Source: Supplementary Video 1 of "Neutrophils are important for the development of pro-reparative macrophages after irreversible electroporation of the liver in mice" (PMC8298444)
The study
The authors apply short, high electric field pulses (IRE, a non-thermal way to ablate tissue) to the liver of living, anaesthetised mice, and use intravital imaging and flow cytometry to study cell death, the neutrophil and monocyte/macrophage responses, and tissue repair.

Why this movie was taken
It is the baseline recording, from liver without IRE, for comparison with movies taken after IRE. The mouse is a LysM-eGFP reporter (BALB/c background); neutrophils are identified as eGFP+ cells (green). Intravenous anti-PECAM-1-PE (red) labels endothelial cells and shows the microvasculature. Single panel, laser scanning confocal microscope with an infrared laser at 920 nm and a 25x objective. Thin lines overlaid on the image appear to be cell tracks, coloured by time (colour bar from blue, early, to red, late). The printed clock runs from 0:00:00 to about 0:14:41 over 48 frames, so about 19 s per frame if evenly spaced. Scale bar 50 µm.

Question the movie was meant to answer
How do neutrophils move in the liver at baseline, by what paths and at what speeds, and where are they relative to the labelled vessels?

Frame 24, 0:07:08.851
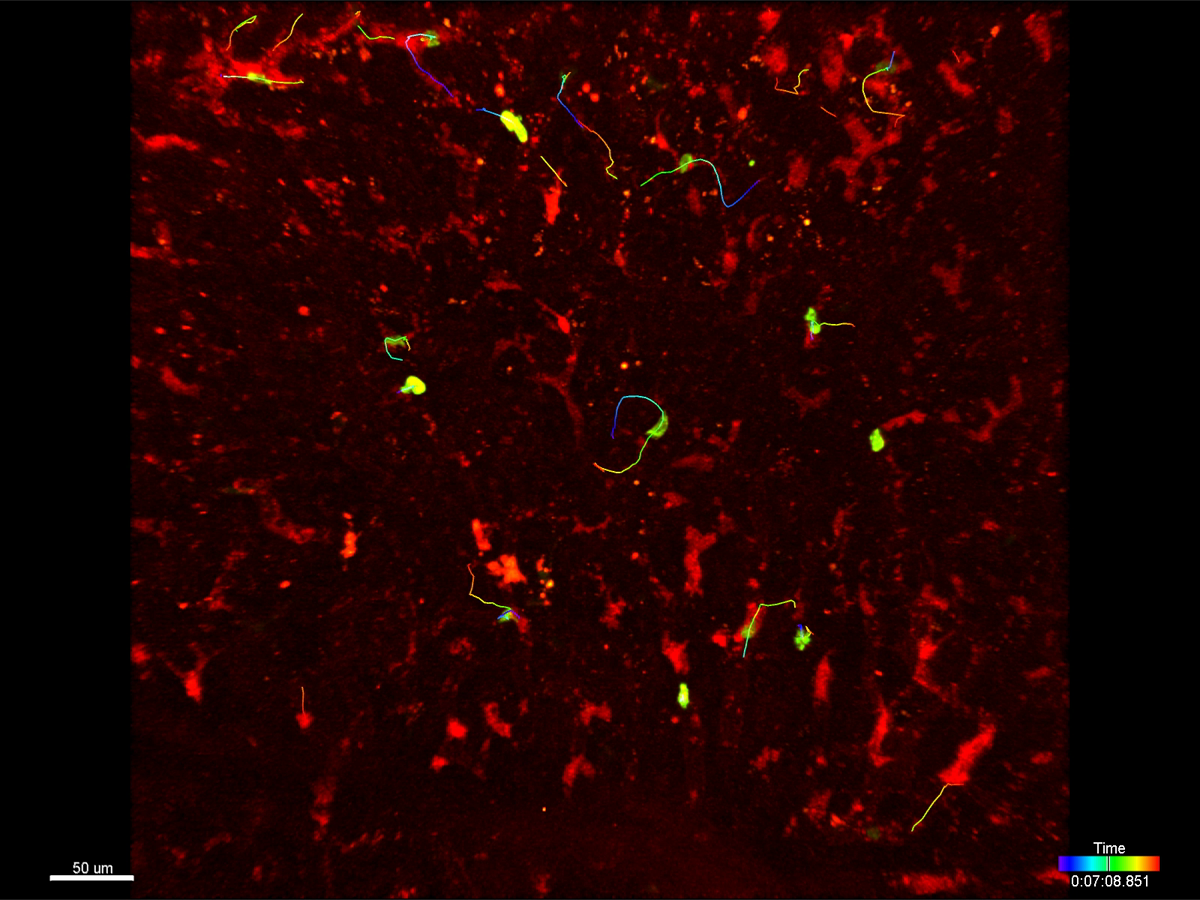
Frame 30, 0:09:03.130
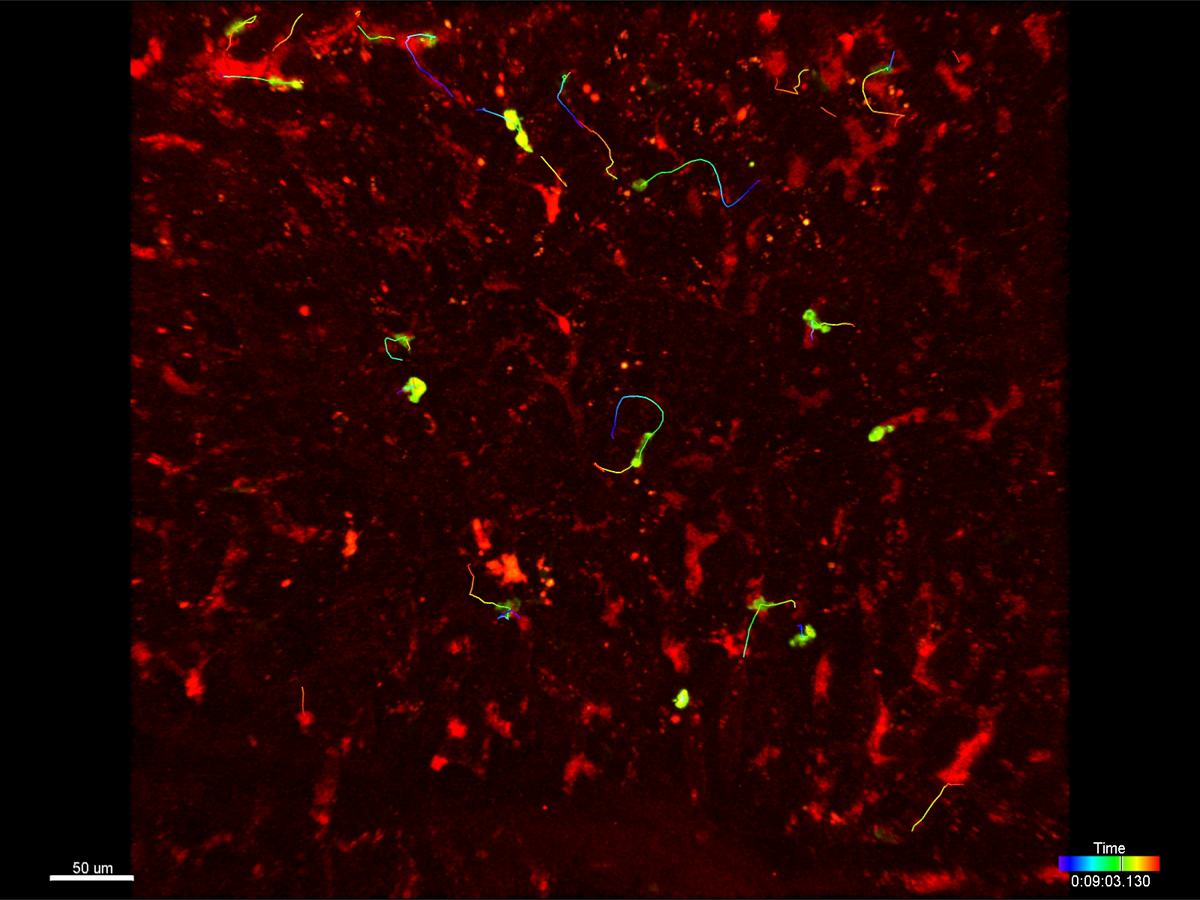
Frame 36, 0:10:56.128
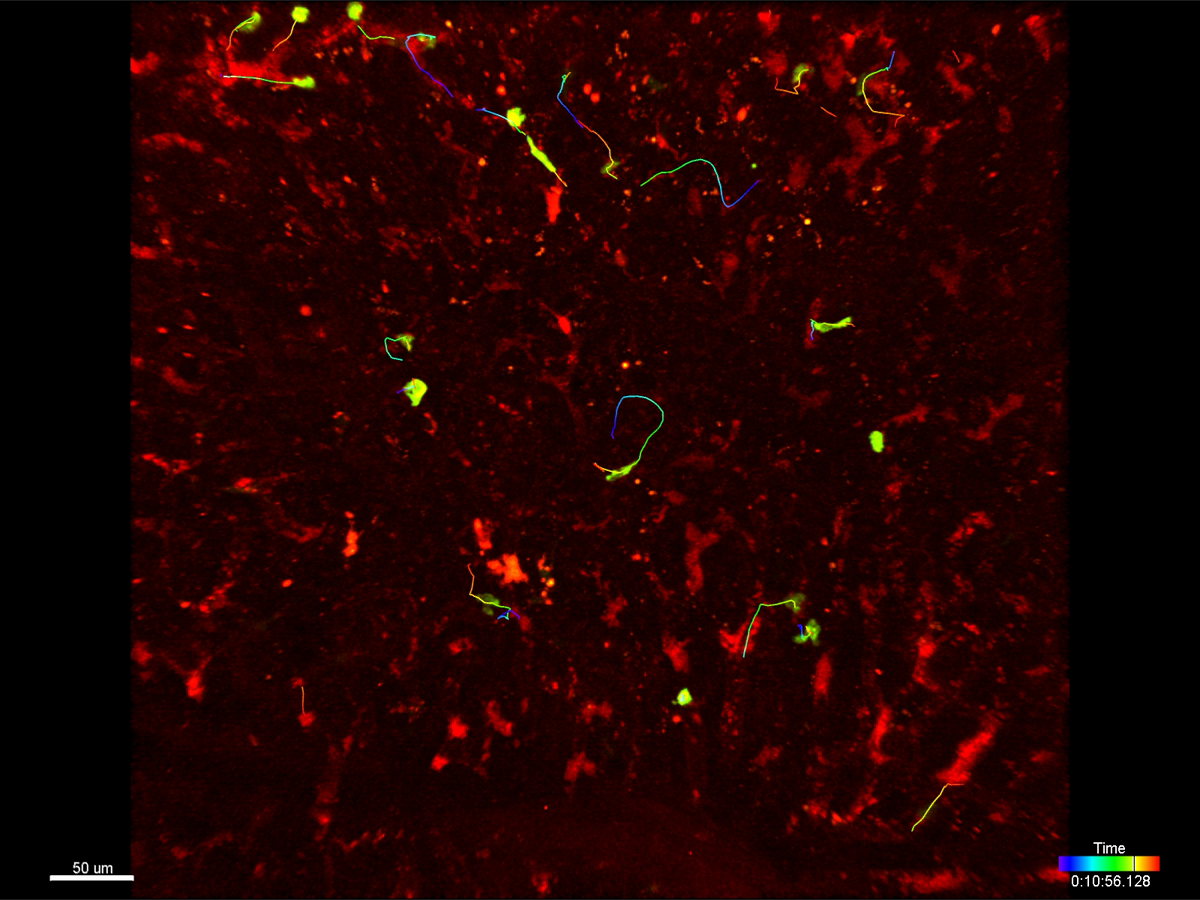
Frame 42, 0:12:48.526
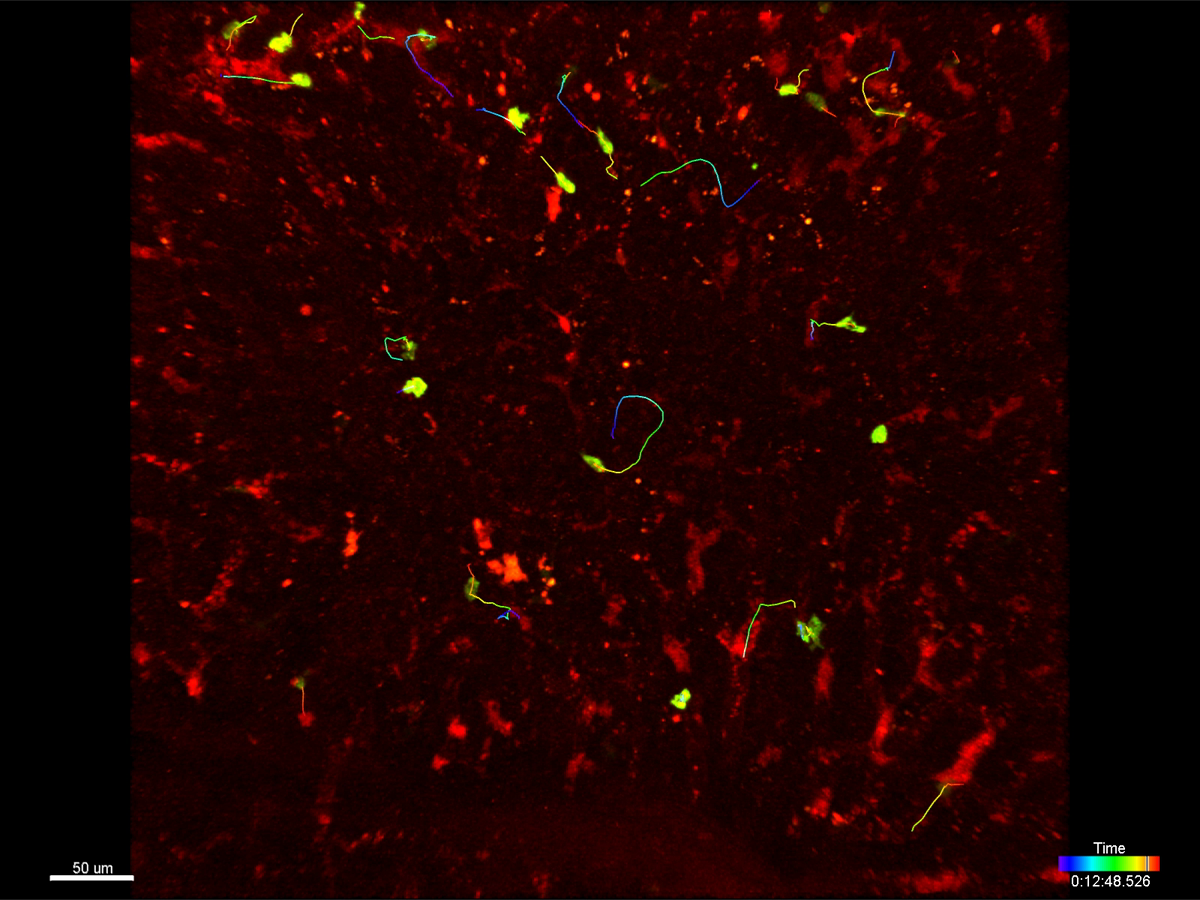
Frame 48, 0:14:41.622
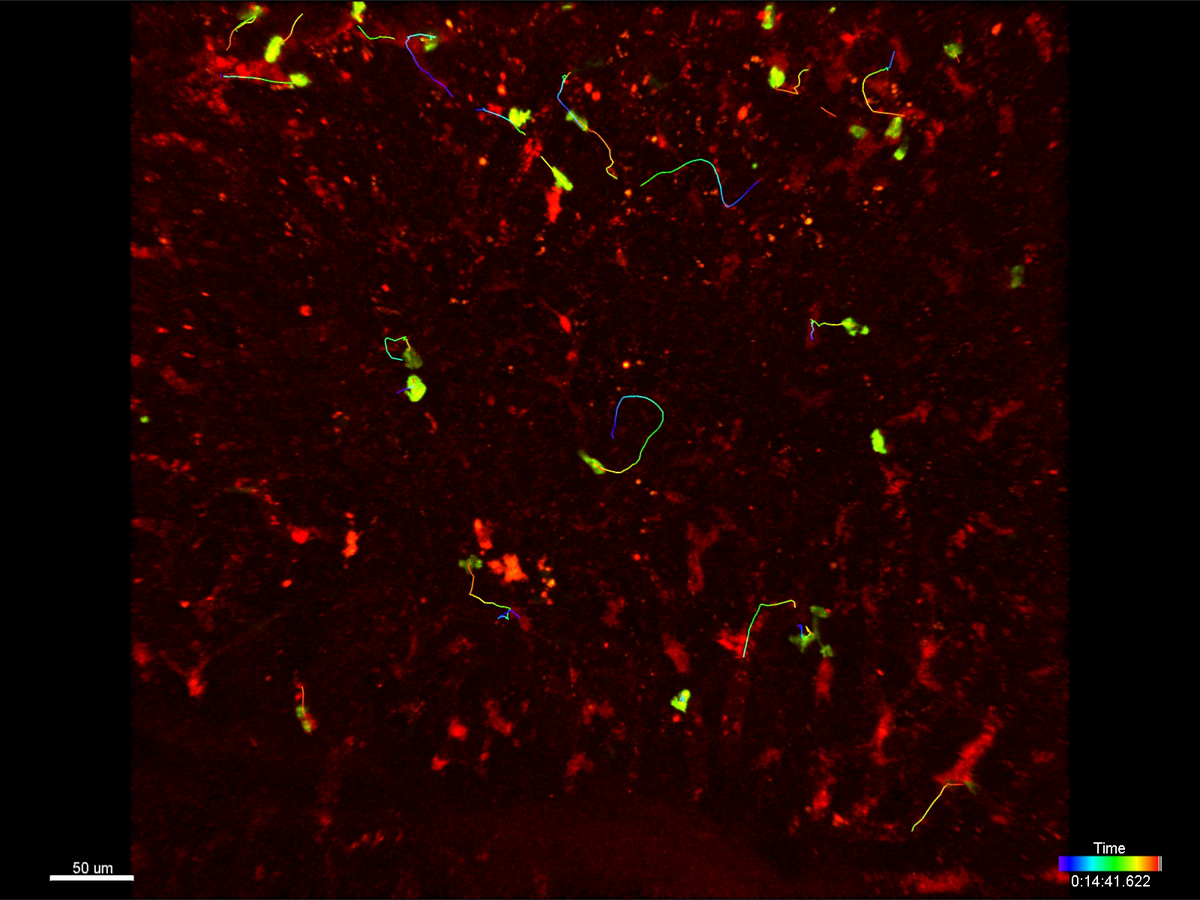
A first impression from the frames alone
Neutrophil numbers rise late in a liver that received no electroporation. Seen: visible eGFP+ cells stay near ten until about 9 min, then reach about 25 by the end, mostly along one edge. Inference: surgery, window pressure, laser exposure or the anti-PECAM-1 antibody may be slowly activating the sinusoids, so this control may not be a stable baseline for the post-IRE movies. A focal or tilt change that uncovers cells already present is the main rival.

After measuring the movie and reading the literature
More neutrophils appear in an untreated control liver
In one 15-minute film of a mouse liver that got no electrical pulses, the number of visible neutrophils roughly doubles or more, mainly along one side of the picture, but one film of unknown depth cannot say whether the liver was recruiting them or they were simply passing into view.

In a resting liver, neutrophils pass through the sinusoids and the number in view should stay roughly level. In this one untreated recording it does not. The counter finds 8 eGFP+ cells in the first frame, 14 at 9 min and 26 at the end, with the same direction at three thresholds. Split cells and dim early cells reduce this to about 10 to 23 by eye. Most of the gain is in the top quarter of the image (2 to 14), near a larger PECAM-1+ vessel at the left; this is the field border, not a tissue edge. The rise begins early, so the first reader's flat phase is too strong.

The decisive tests are missing: no depth stack, no second untreated liver, no run without antibody. What could be tested is focus, and the result is mixed. In the top quarter 52 of 56 autofluorescent specks are kept, but below y=450 only 23 of 34 are, and the red pattern changes everywhere, with slightly more new red peaks at the top. Red also fades by about 35%. Of nine newcomers checked, five reach most of their brightness within one 19 s frame, one in two frames and three fade in. I therefore hold at about 75% that cells truly arrive in the imaged slab. Cells moving up or down from neighbouring depths would look the same, and that is not recruitment into the liver.

The cause is untested. The lobe was exteriorized, under suction and given anti-PECAM-1 30 min earlier, so mild activation is plausible. A run of cells through one vessel is at least as likely. The five other movies are all post-IRE: one rises clearly, two weakly, one falls by more than half and one fluctuates. They cannot serve as controls, and the falling one argues against a universal imaging effect.

The paper does not plot number within a recording (Figs 1 and 2). Fig 1c gives one value per animal, and the final count here lies within the no-IRE points, about 23-57 by eye. The large late increase after IRE is not challenged. The Fig 1a no-IRE still is an early, sparse view of this movie. The nearest study opened, PMC5770890, reports no difference between sham times, data not shown, which counts against a strong preparation effect over hours. What remains is a single-movie caution: baseline counts can depend on which minute is counted.

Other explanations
1. Focus, depth or tilt change uncovers cells already present (about 20%). For: red turnover in every band and slightly more new red peaks at the top (26/101, 22/111); 11 of 34 specks lost below y=450; 3 of 9 births gradual. Against: 52 of 56 top specks kept where most cells appear. A shift of a few micrometres is not excluded, because speck visibility with depth was not calibrated.
2. Bleaching or display scaling lets more objects pass the ratio test (under 5%). For: red falls about 35%. Against: green area itself rises 3.6-fold and two persistent isolated cells are flat.
3. Splitting and missed dim cells: real, a few counts, not the whole rise.
4. Ordinary local fluctuation in traffic (about 45% as cause). For: arrivals cluster on one side; Movie 2 falls and Movie 6 fluctuates. Against: few departures here.
5. Preparation-driven activation (about 35% as cause). For: the preparation. Against: Movie 2, same kind of preparation, falls; PMC5770890 reports no change between sham times. Untested.
6. Laser damage (under 10%): by eye no convergence on one spot. Untested.
7. Anti-PECAM-1 effect: untestable; no antibody-free untreated movie.

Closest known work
Nearest opened: PMC5770890, LysM-eGFP mouse liver, intravital confocal, sham laparotomy. Same reporter, organ and concern. It states that sham groups did not differ at any time after surgery in any parameter (data not shown). Differs: hours, between animals; no count within one recording. What is left as new: a minute-scale rise inside one no-injury recording, N=1.
PMC8298444 (source, opened): same movie, baseline treated as one value.
PMC7527534 (opened by keyword): review of live liver imaging; passages returned cover reporters and injury, none on baseline drift.
Not opened, search listing only: PMC9808741 (hepatic ischaemia-reperfusion with sham controls), PMC11367956 (LysM-eGFP heart, suction window, anti-CD31).
That surgery and imaging can recruit neutrophils is established knowledge, not something I found measured. No paper found in the searches counts neutrophils this way; the search covers titles and abstracts only.

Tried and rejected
Focus drift as the main cause: weakened in the top quarter (52/56 specks), not excluded, and partly supported below y=450 (23/34 specks) and by red turnover. Threshold artefact: rejected, three thresholds agree. Overlay tracks as cells: masked. A general rise in all movies: rejected, Movie 2 falls. Exact arrival and departure rates: abandoned because tracking has swaps and splits. First version of the speck and red-feature test gave no output; rerun as a check. In my first filing the threshold for Movies 2-5 was misstated as 40 (it was 60), Movie 3 was given at one threshold only, and I said red turnover did not match where cells appear; that was too strong. No calls remained for further tests.

